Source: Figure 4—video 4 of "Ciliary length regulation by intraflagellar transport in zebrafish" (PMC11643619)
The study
The authors film intraflagellar transport (IFT), the motor-driven traffic of protein complexes along cilia, in several cell types of living zebrafish larvae, and test which factors affect it, including motors, BBSome proteins and chemical modifications of tubulin.

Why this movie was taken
It belongs to the tests of tubulin modification. The shared caption lists kif17, kif3b, bbs4 and ttll3 mutants; the text assigns this file to ttll3, which encodes an enzyme that adds glycine to ciliary tubulin. The mutant allele is an 8 bp insertion predicted to truncate the protein. It shows cilia of the ear crista in an anaesthetised larva, about 4 days old. Ift88-GFP, an IFT component expressed after heat shock, is the only marker (single panel, grey; bright is more Ift88-GFP). Spinning-disk confocal, single focal plane, 200 ms exposure; the printed clock runs from 0.00 to 47.76 s, about 0.24 s per distinct frame. Scale bar 10 µm. No control is shown in this file.

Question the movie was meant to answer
How does Ift88-GFP behave along crista cilia in a ttll3 mutant, in what directions and how fast does any signal move?

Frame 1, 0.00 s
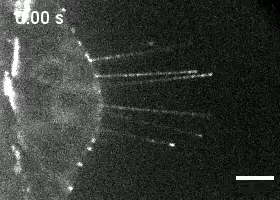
The hair cells of the ear crista each extend a single long kinocilium from their apical surface into the fluid-filled canal, where its deflection helps the larva sense head rotation. A cilium cannot make its own proteins, so IFT trains carry building material along its microtubule doublets: kinesin-2 motors drive them to the tip and dynein-2 returns them to the base. Ift88 belongs to the IFT-B part of these trains, so Ift88-GFP marks the cargo carriers rather than the axoneme itself. Ttll3 adds glycine to tubulin, and the experiment asks whether trains still run, and at what speed, when that enzyme is probably truncated.

In this mutant, Ift88 has entered the cilia and reached far along them: several extend from the curved epithelial surface, with the longest labelled stretches about 25–30 µm. The label is beaded, as expected of separate trains, though one frame cannot give direction or speed. Bright spots along the apical surface are probably Ift88 pools at ciliary bases. One lower cilium has a strong spot at its visible end, perhaps trains gathered at the tip, but fainter or broken cilia may partly leave the focal plane. Cell bodies hold diffuse Ift88-GFP; the intense patches along the basal side probably reflect cells expressing more of it.

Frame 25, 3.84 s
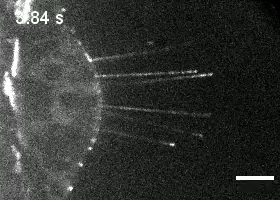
Ift88 trains are running in these mutant cilia, and in both directions. The cilia stay still while beads slide along them. On the lowest cilium, the spot about 5 µm short of the visible end moves outward at roughly 0.8–0.9 µm/s and by 3.84 s lies about 2 µm short of the end spot. On the uppermost cilium, another train advances from about 7 to 11 µm from the base, at about 1 µm/s. Kinesin-2 is the expected motor for this direction, although the movie does not label it. On the upper central cilium, a fainter bead instead appears about 16 µm out near 2.9 s and is close to 13 µm by 3.84 s, heading for the cell body at nearly 2 µm/s, as expected of dynein-2. Beads lie close together, so many neighbours are still hard to separate by eye, and the faintest changes are within noise.

The end spot on the lowest cilium persists, supporting a tip pool of Ift88. In other cilia, trains reorganise at the tip before dynein-2 carries them back, so a steady spot could still exchange its contents. Spots at the apical surface, the likely basal pools, also hold their places, with no clear build-up or depletion over four seconds.

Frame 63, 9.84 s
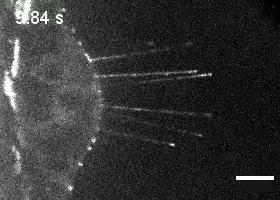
Ift88 now shows both halves of its circuit. On the lowest cilium the outward train slows over its last micrometre or two and reaches the neighbourhood of the end pool at about 6–7 s; near 8 s an inward train leaves there and is about 15 µm from the base by 9.84 s, moving at about 2 µm/s. It may carry some of the same Ift88, but I cannot show that: in Chlamydomonas, arriving trains split and mix at the tip before returning trains are assembled (PMC5662288).

The other cilia show the same two-way traffic. On the upper central cilium, an inward train runs from about 13 µm to within 3 µm of the base at 1.9 µm/s. On the uppermost cilium, one train travels out to about 17 µm while a new one has only reached 4 µm, which leaves the dim gap between them. The long cilium below the central pair becomes uneven because outward trains have reached about 10 and 13 µm, while another returns from 25 to 18 µm at 1.8 µm/s. For comparison, IFT in mammalian cells usually runs at about 0.3–0.7 µm/s both ways (PMC4171540), so both directions are quicker here.

The bright end spot on the lowest cilium persists throughout, as do most apical spots, compatible with arrivals and departures roughly balancing or with some Ift88 being held there.

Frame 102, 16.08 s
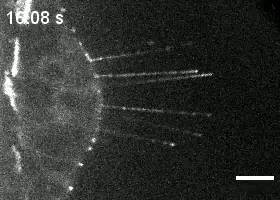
Ift88 trains pass one another on the same cilium, and a returning train can now be followed. On the long cilium below the central pair, the compact bead about 8–9 µm from the base at 14.88 s lies on an inward path from about 12 µm at 13.7 s to 6.6 µm at 16.08 s, a speed of about 1.9 µm/s, as dynein-2 traffic would give. The beads 2–3 µm farther out at 16.08 s belong to slower outward trains that it has crossed. An earlier inward train takes a similar path from about 10 to 5 µm.

On the uppermost cilium, the spot roughly 20 µm out is present throughout and is brightest near 14–16 s, just after the outward train last seen at 17 µm runs up to it. That train cannot be traced farther, so the spot is probably where this bright cilium ends. The fainter label beyond may belong to another cilium lying almost in line, or to the same cilium leaving focus.

The lowest cilium again has a weak spot about 5 µm short of its end pool: it is a new outward train, with another close ahead of it. The pool itself dims by about a fifth in this interval, so its steady appearance hides some turnover or a small focus change. The upper central cilium also holds a spot at its end, so distal accumulation is not unique to one cell.

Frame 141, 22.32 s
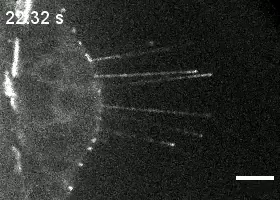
Ift88 enters these cilia irregularly, and that spacing explains the uneven label. On the long cilium below the central pair, the bright outward trains move on toward about 13–21 µm while few bright ones follow, so the stretch between about 7 and 15 µm loses roughly a quarter of its Ift88-GFP by 22.32 s. General bleaching would not account for this, because the stretch beyond 15 µm does not dim. The last part of the inward run seen earlier reaches about 2 µm from the base near 19 s.

The uppermost cilium, in contrast, has several outward trains in a row: one that entered near 5 s is now about 13–14 µm out, another is near 7 µm, and a newer one lies close to the base. An inward train also crosses this stretch, so the basal brightness is mostly newly entered Ift88 with some returning. The spot 20 µm out remains, a little weaker than at 14–16 s. A nearby steady spot lies off this cilium's line, at the end of a faint shaft of its own, so it probably marks another cilium's tip.

On the upper central cilium, an outward train reaches the end at about 20–21 s and the end spot grows by about a third over this stretch of the movie. That pool therefore gains Ift88 by delivery, while the pool on the lowest cilium stays strong.

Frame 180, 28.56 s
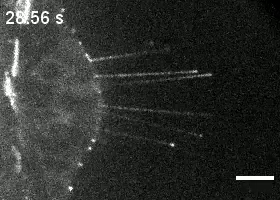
An end pool of Ift88 now sends material back. On the upper central cilium, an inward train leaves the end at about 23 s and reaches about 16 µm from the base by 28.56 s, moving at 2 µm/s, as dynein-2 would drive it. The end spot, which had grown as an outward train arrived, loses about a quarter of its Ift88-GFP over the same few seconds. Arrival and departure at the tip are therefore separate events in this mutant, two to three seconds apart, although I cannot show that the returning Ift88 is the same that arrived.

The uppermost cilium loses the concentration in its first 7 µm because those trains travel outward, so its signal is spread more evenly to about 14 µm. Its spot near 20 µm never disappears; it brightens slightly near 24–26 s, as another outward train reaches it, which again suits the end of this cilium.

The long cilium below the central pair stays dim between about 7 and 15 µm. Its earlier group has gone farther out, and the next bright outward train is only about 1–2 µm from the base at 28.56 s, so trains enter it in uneven bursts. The lowest cilium keeps its strong end pool, and most apical spots persist, with no visible basal depletion.

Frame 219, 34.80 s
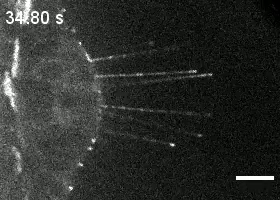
Individual Ift88 trains can now be followed for many seconds in these mutant cilia. The compact bead about 12 µm from the base of the upper central cilium at 34.80 s is one outward train, about 8 µm out at 28.56 s and moving at about 0.75 µm/s. It brightens briefly near 31 s, about 9–10 µm out, where the inward train that left the tip crosses it, so part of the local brightness there is two trains overlapping. Two faint stationary bright points near 11–12 µm also add to the bead at 34.80 s.

The long cilium below the central pair carries traffic both ways: the bead near 6 µm is an outward train that entered at about 28 s, whereas the one near 11 µm is returning from about 18 µm at 1.9 µm/s. On the lowest cilium, the spot again about 5 µm short of the end pool is a passing outward train, with another about 2 µm behind it, not a fixed pausing site.

On the uppermost cilium, no outward train is seen reaching the spot near 20 µm, and the spot fades to its weakest. Within the epithelium, a dim round area with a brighter rim is probably a nucleus surrounded by cytoplasmic Ift88. Its contrast fluctuates without a lasting change and the tissue does not shift, so these train movements are not explained by the crista passing through focus. End and apical pools persist.

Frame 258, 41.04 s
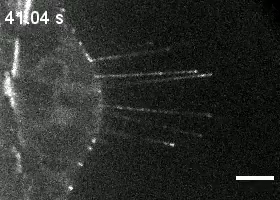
Outward Ift88 traffic is clear on most of these mutant kinocilia. On the upper central cilium, the compact bead at about 12 µm at 34.80 s is the same train that lies near 17 µm at 41.04 s; it moves continuously at about 0.8 µm/s, a plausible kinesin-2 speed.

On the lowest cilium, the bead within about 2 µm of the end pool is also an outward train, which was about 8 µm short of the pool at 34.80 s and has moved at about 0.9 µm/s. The train that was 5 µm short at 34.80 s has reached the same distal stretch just ahead of it. Ift88 is therefore joining, not leaving, that end region here.

On the uppermost cilium, an outward train runs from about 16 µm at 35 s to 20 µm at about 39 s, and the spot there brightens as it arrives, from its weakest level to about its earlier strength. The spot thus behaves like an end pool that is refilled by trains. On the long cilium below the central pair, the outward train that was near 6 µm reaches 11 µm, and a further train follows at about 5–6 µm, so the stretch that had been dim fills again.

The label near the base of the lowest cilium has weakened gradually, along with the cell bodies, as slow bleaching would produce; it need not mean fewer trains entering. End and apical pools largely persist.

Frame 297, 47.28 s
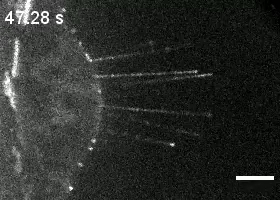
Trains run both ways on the same cilium to the end of the recording. On the upper central cilium, the outward train continues past 17 µm to about 20 µm by 44 s. A different, inward train passes it near 41 s: it can be followed from about 15 µm at 41.5 s, through 8 µm at 45.12 s, to about 5 µm at 47.28 s, at 1.9 µm/s. Inward trains are thus about twice as fast as outward ones, as expected if dynein-2 and kinesin-2 drive the two directions.

On the lowest cilium, the outward train reaches the end region at about 43–44 s without a lasting gain in the pool. A short inward streak follows at about 44–45 s, so Ift88 may be leaving soon after arrival, but this is too brief to be sure. The uppermost cilium's spot near 20 µm stays bright after its last arrival. Faint label extends beyond it, either another cilium nearly in line or a defocused continuation. The spot at the end of the faint cilium just above the lowest one has weakened more than the others, through loss of Ift88, bleaching or defocus.

Truncating Ttll3 has evidently not kept Ift88 out of cilia, blocked either direction or made transport obviously slow. Whether it changes speed needs matched sibling controls and several larvae.

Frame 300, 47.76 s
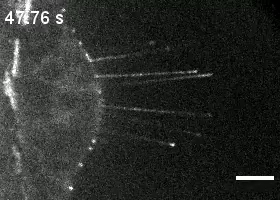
Half a second is too short for Ift88 to redistribute far, so this last interval mainly shows trains finishing short steps. On the upper central cilium, the inward train about 5 µm from the base loses its prominence as it nears the brighter basal stretch. At 1.9 µm/s it can have covered only about 1 µm. The point near 12 µm that stands out at 47.76 s is not that train: a faint bright point has stayed there through earlier frames, so this is a stationary feature, perhaps Ift88 held on the shaft, becoming noticeable as the moving bead fades.

On the long cilium below the pair, the bead near 10 µm lies on an outward path, but its expected advance of about 0.4 µm is too small to judge here. The lowest cilium's end pool and most apical pools also hold, as expected over this time. Ift88 therefore enters these mutant cilia, runs to their ends and returns until the recording stops. What this file cannot show is whether losing Ttll3 changes any of it.

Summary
Crista hair cells maintain their kinocilia by IFT: in other work, kinesin-2 carries trains containing Ift88 to the tip and dynein-2 returns them. In this ttll3 mutant, Ift88-GFP already extends along several cilia at 0.00 s, with labelled stretches up to about 25–30 µm. The cilia stay still while trains move along them in both directions throughout. On the lowest cilium, a train about 5 µm short of the end at 0.00 s reaches the end region by about 7 s, and an inward train leaves it near 8 s. On the upper central cilium, an outward train arrives at about 20–21 s, the end spot grows by about a third, and an inward train departs at about 23 s as the spot shrinks again. Another outward train on that cilium goes from about 12 µm at 34.80 s to 17 µm at 41.04 s, and a different one returns from 15 to 5 µm between 41.5 and 47.28 s. Trains enter irregularly: the long cilium below the central pair dims between about 7 and 15 µm from its base by 22.32 s, stays dim at 28.56 s, and refills by about 38–41 s. Apical spots persist, and cell bodies lose about a fifth of their signal, probably by bleaching. The tissue does not drift noticeably.

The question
The movie answers the question for this larva. Ift88-GFP moves along all six cilia in both directions. Outward trains run at about 0.8–0.85 µm/s (50 track segments) and inward ones at about 1.8–1.9 µm/s (44 segments; a long run may contribute more than one). Both are faster than the 0.3–0.7 µm/s reported in mammalian cells (PMC4171540). Whether Ttll3 affects speed is not settled. In the study's crista movie without a named mutation, the same measurement gives about 0.5 µm/s outward and 1.2 µm/s inward, and its other crista movies fall between about 0.4 and 0.8 outward and 1.05 and 1.5 inward. The ttll3 larva is therefore not slow and lies at the fast end, but one larva per condition, with possible differences in temperature or expression, cannot show that losing Ttll3 speeds IFT. In Chlamydomonas, a ttll3 mutant has normal amounts and localisation of several IFT proteins (PMC11244163), compatible with IFT not requiring this enzyme.

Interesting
1. End pools differ. The upper central cilium's pool grows when a train arrives and shrinks when one leaves, whereas the lowest cilium's strong pool stays within about a fifth of its starting level. The exchange is clear in the first; whether the second also holds static Ift88 is uncertain. Photobleaching the pools, in mutants and siblings, would test retention against exchange.

2. A spot near 20 µm on the uppermost cilium is present throughout and brightens as outward trains reach it (about 14–16, 24–26 and 39–41 s). No outward train was traced beyond it, so it is probably this cilium's tip, with the fainter label farther out from another cilium in line. A site where the shaft leaves focus remains possible. Fast volumetric imaging with an axonemal marker would separate these.

3. Several apical spots along the lower epithelium persist without a visible cilium. They may be basal pools of out-of-plane kinocilia, or belong to short cilia or supporting cells. Their identity is open. Staining for basal bodies, acetylated tubulin and hair cells would establish it.

